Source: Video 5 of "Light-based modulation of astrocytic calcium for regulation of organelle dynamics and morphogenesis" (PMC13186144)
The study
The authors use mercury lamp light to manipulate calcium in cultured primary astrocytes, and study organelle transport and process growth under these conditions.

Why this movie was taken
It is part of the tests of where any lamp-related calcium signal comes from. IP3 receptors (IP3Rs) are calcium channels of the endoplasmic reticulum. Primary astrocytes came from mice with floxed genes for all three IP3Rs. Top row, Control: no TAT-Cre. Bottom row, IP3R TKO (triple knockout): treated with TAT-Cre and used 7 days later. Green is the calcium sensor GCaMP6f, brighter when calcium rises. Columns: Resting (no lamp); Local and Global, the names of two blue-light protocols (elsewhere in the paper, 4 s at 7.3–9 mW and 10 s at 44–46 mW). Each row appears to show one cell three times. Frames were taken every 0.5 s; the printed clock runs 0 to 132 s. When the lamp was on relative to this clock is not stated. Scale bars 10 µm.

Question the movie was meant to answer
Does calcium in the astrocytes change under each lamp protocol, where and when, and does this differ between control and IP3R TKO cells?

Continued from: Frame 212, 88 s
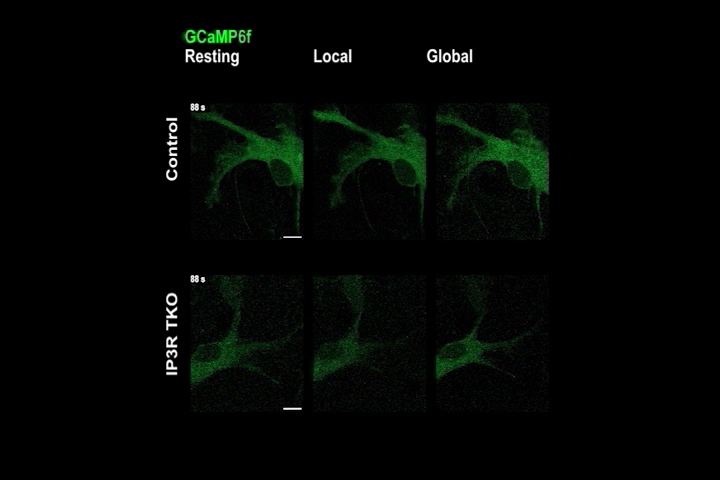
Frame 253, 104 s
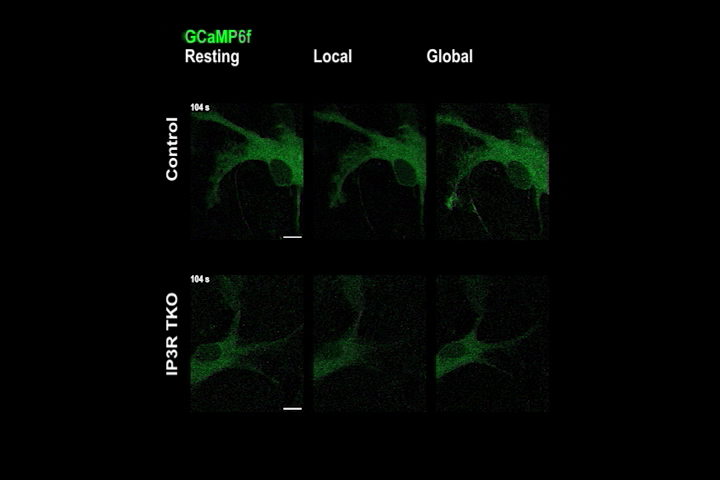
The control astrocyte in Global has settled from large regional flares to small events confined to one process tip. No flare appears at the junction, soma margin or straight process after 84 s. Falling IP3 or partly emptied ER stores could explain such a lull.

From about 102 s, GCaMP6f is bright at the curved process tip, dips slightly near 103 s and is still raised at 104 s while the process base and soma stay quiet. The dip suggests calcium is released or admitted again rather than simply lingering.

The neighbouring fibre lights along most of its length at 101 to 102 s and is fading by 104 s. It fired with this tip at 4 s too, so contact or a shared signal is possible, but its flash at 92 to 93 s came without the tip.

In Local, the straight-process rise is gone by 90 s. The middle of the curved process brightens at 98 s, and its base and fine protrusions at 100.5 to 101.5 s, as the nearby part of the fibre also lights. So the lull in Global does not mark a general silence of this process. Resting and the TKO cell show no clear transient.

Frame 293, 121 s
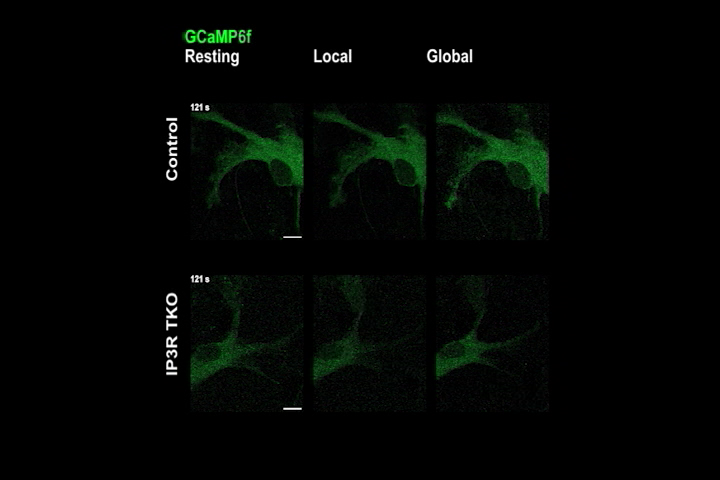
The control astrocyte in Global stays in its quieter mode, with calcium rising only in the outer curved process while the junction and soma remain near baseline. The tip signal seen at 104 s is gone by 106 s. At 115 s a spot a short way up the process brightens and the tip follows within half a second, peaking at 116 s and clearing by 118 s. The tip then fires again from about 119 to 121 s, so it can refire within about 3 s without recruiting the base. Local IP3R release or plasma-membrane entry would both fit. Low IP3 could keep the junction below threshold, but this is a guess.

In Local, the same tip fires at 113 to 116 s, to about three times baseline, and the signal reaches the middle of the process. Tip signalling is therefore not special to Global.

The neighbouring fibre is bright in Global at 107 and 109 s while the tip is dim, and only faint as the tip fires at 115 to 116 s. That weakens my earlier idea that the two share a signal. The fibre also flashes in Local at 111 to 112 s.

Resting shows only a brief spot on fine branches at 109 s, and the TKO cell shows no clear transient.

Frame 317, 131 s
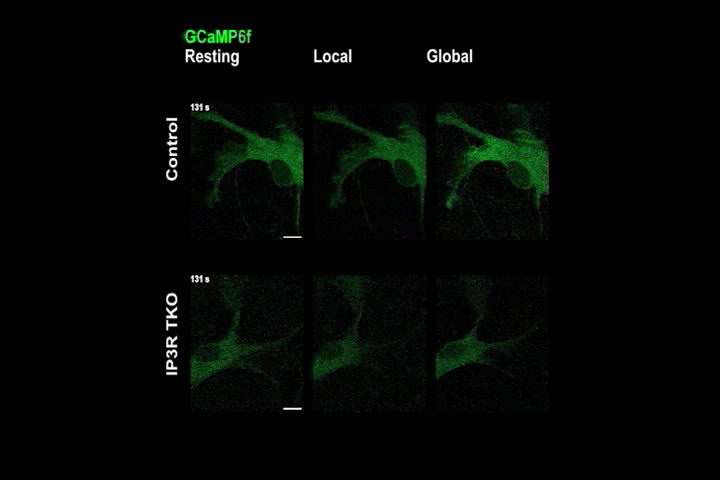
The control astrocyte in Global comes out of its lull: calcium rises again at the junctional soma and curved-process base by 131 s, so the ER store, if that is the source, was not exhausted. The curved process tip fires first, at 128 to 129 s, about 9 s after its last peak, and is fading by 130 s. The stretch between tip and base stays dimmer at 131 s, so two separate sites fit better than one inward wave.

In Local, the control cell gives its strongest event. At 124 s GCaMP6f brightens in the curved process near its base and in its fine protrusions, peaks at 125 s at more than three times baseline, and is gone by 127 s with only a slight rise in the adjoining soma. The same base also fired in Local at 14 and 101 s, so this site responds in both conditions but stays below the threshold for spread in Local.

The neighbouring fibre flashes alone in Global at 123 s. Resting and the TKO cell stay quiet. Overall, large, repeated regional flares under Global appear only in the control, consistent with IP3R-dependent release. The TKO cell's weaker rises, the control's strong flare at rest, two cells and unknown lamp timing keep this from being proof.

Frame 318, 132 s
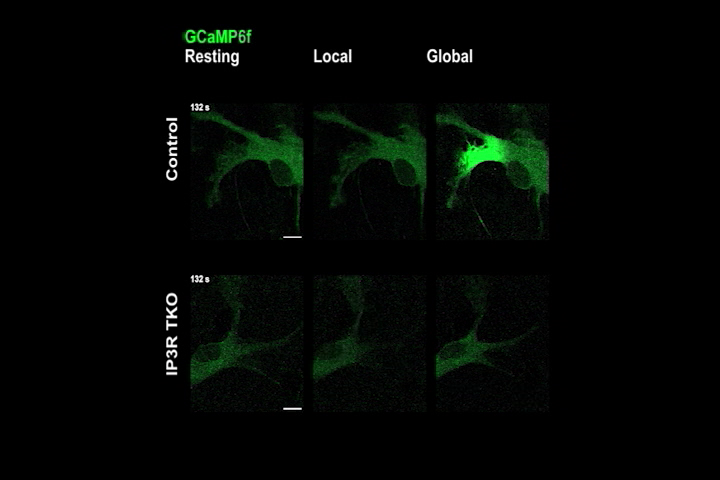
The control astrocyte in Global turns the modest rise at its junctional soma and curved-process base into a full regional flare, among the strongest in the movie. Within 1 s, GCaMP6f goes from slightly raised to very bright there and in the fine protrusions. A small rise followed by this abrupt jump fits calcium recruiting more IP3Rs once a threshold is passed, though a burst of entry remains possible. The straight process stays dim, so unlike at 56 to 57 s the junction did not need a signal arriving along it. The tip is fading and the outer curved process stays low, which supports separate sites.

The flare again stops steeply before the nucleus, and the record ends before it clears. Such strength makes lasting ER depletion an unlikely cause of the earlier lull, if the ER is the source. The neighbouring fibre also lights, perhaps by coincidence. Resting, Local and the TKO cell stay quiet, so the contrast holds to the end, still between two cells.

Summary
Astrocytes keep cytosolic calcium low by pumping it into the ER and out of the cell. IP3Rs can release ER calcium, and calcium helps open more of them, so release can spread. In Global, the control cell's GCaMP6f signal was high at 0 s and fell over about 10 s. The cell then fired repeated regional transients: the straight process at 11, 22, 51, 57, 68 and 74 s, the curved base and adjoining soma at 19, 38, 49, 56, 58, 67, 82 and 132 s, and the soma margin at 17, 30, 44 and 64 s. Most cleared within 1–3 s. The widest, at 68 s, covered about half the visible cell; after the start none swept it all. Between 84 and 131 s only the outer curved process fired. In Local, the control cell showed confined rises in the curved base (14, 101, 125 s), tip (59, 64, 114 s) and straight process (79–88 s), and in Resting a strong straight-process flare at 75 s. The TKO cell rose faintly in Global (16–25 s), moderately in Local (63 s) and most strongly in Resting (75–78 s).

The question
The movie answers partly. After the first 9 s, about 6.5% of the control cell's visible area was, on average, more than 50% above baseline in Global, against 0.9% in Local and 0.3% in Resting. The TKO cell stayed at or below 0.25% in every column, with its lowest value in Global. This fits IP3R-dependent ER release behind the large Global flares. Local raises the control's activity only modestly, and its single events cannot be firmly credited to the lamp, since the same process flares at rest. The soma also starts bright and dims over the first 10 s or so in every lamp column, in both genotypes, but not in Resting. The control in Global shows this most. So part of the early response may not need IP3Rs, or reflects light acting on the sensor. Despite its name, Global produced regional signals, with a cell-wide rise likely only at 0 s. One cell per genotype, unknown lamp timing, dimmer TKO signal and no control for TAT-Cre itself limit the conclusion.

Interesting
First, most control flares fade at the near edge of the nucleus (38, 58, 82, 132 s), but the widest one (68 s) doubled calcium over half of the nucleus before dying out. Perinuclear cytosol may have fewer IP3Rs or more buffering, so only the largest input enters. In living cortex, calcium reaches the astrocyte soma once more than about 23% of the arbor is active, and whole-cell surges need IP3R2 (PMC11649242). Whether a similar rule holds here is a guess. Uniform uncaging of IP3, with IP3R and ER imaging, would test it.

Second, small rises in the curved process precede large flares (36 before 38 s, 66 before 67 s, 131 before 132 s), while at 57–58 s the junction lit after the straight process. The base may be one trigger site with a threshold for spread; in Local it fires without spreading (14, 125 s). I am moderately sure of the pattern. Faster imaging and graded local IP3 uncaging could map it.

Third, the TKO cell still signals (63 s in Local, 75–78 s at rest). Calcium entry or mitochondrial release could cause this, as both do in astrocyte processes in other work (PMC8533159); so could incomplete recombination. The events are clear, but few. Removing external calcium, blocking mitochondrial release, and checking IP3R loss in the same cell would separate these.

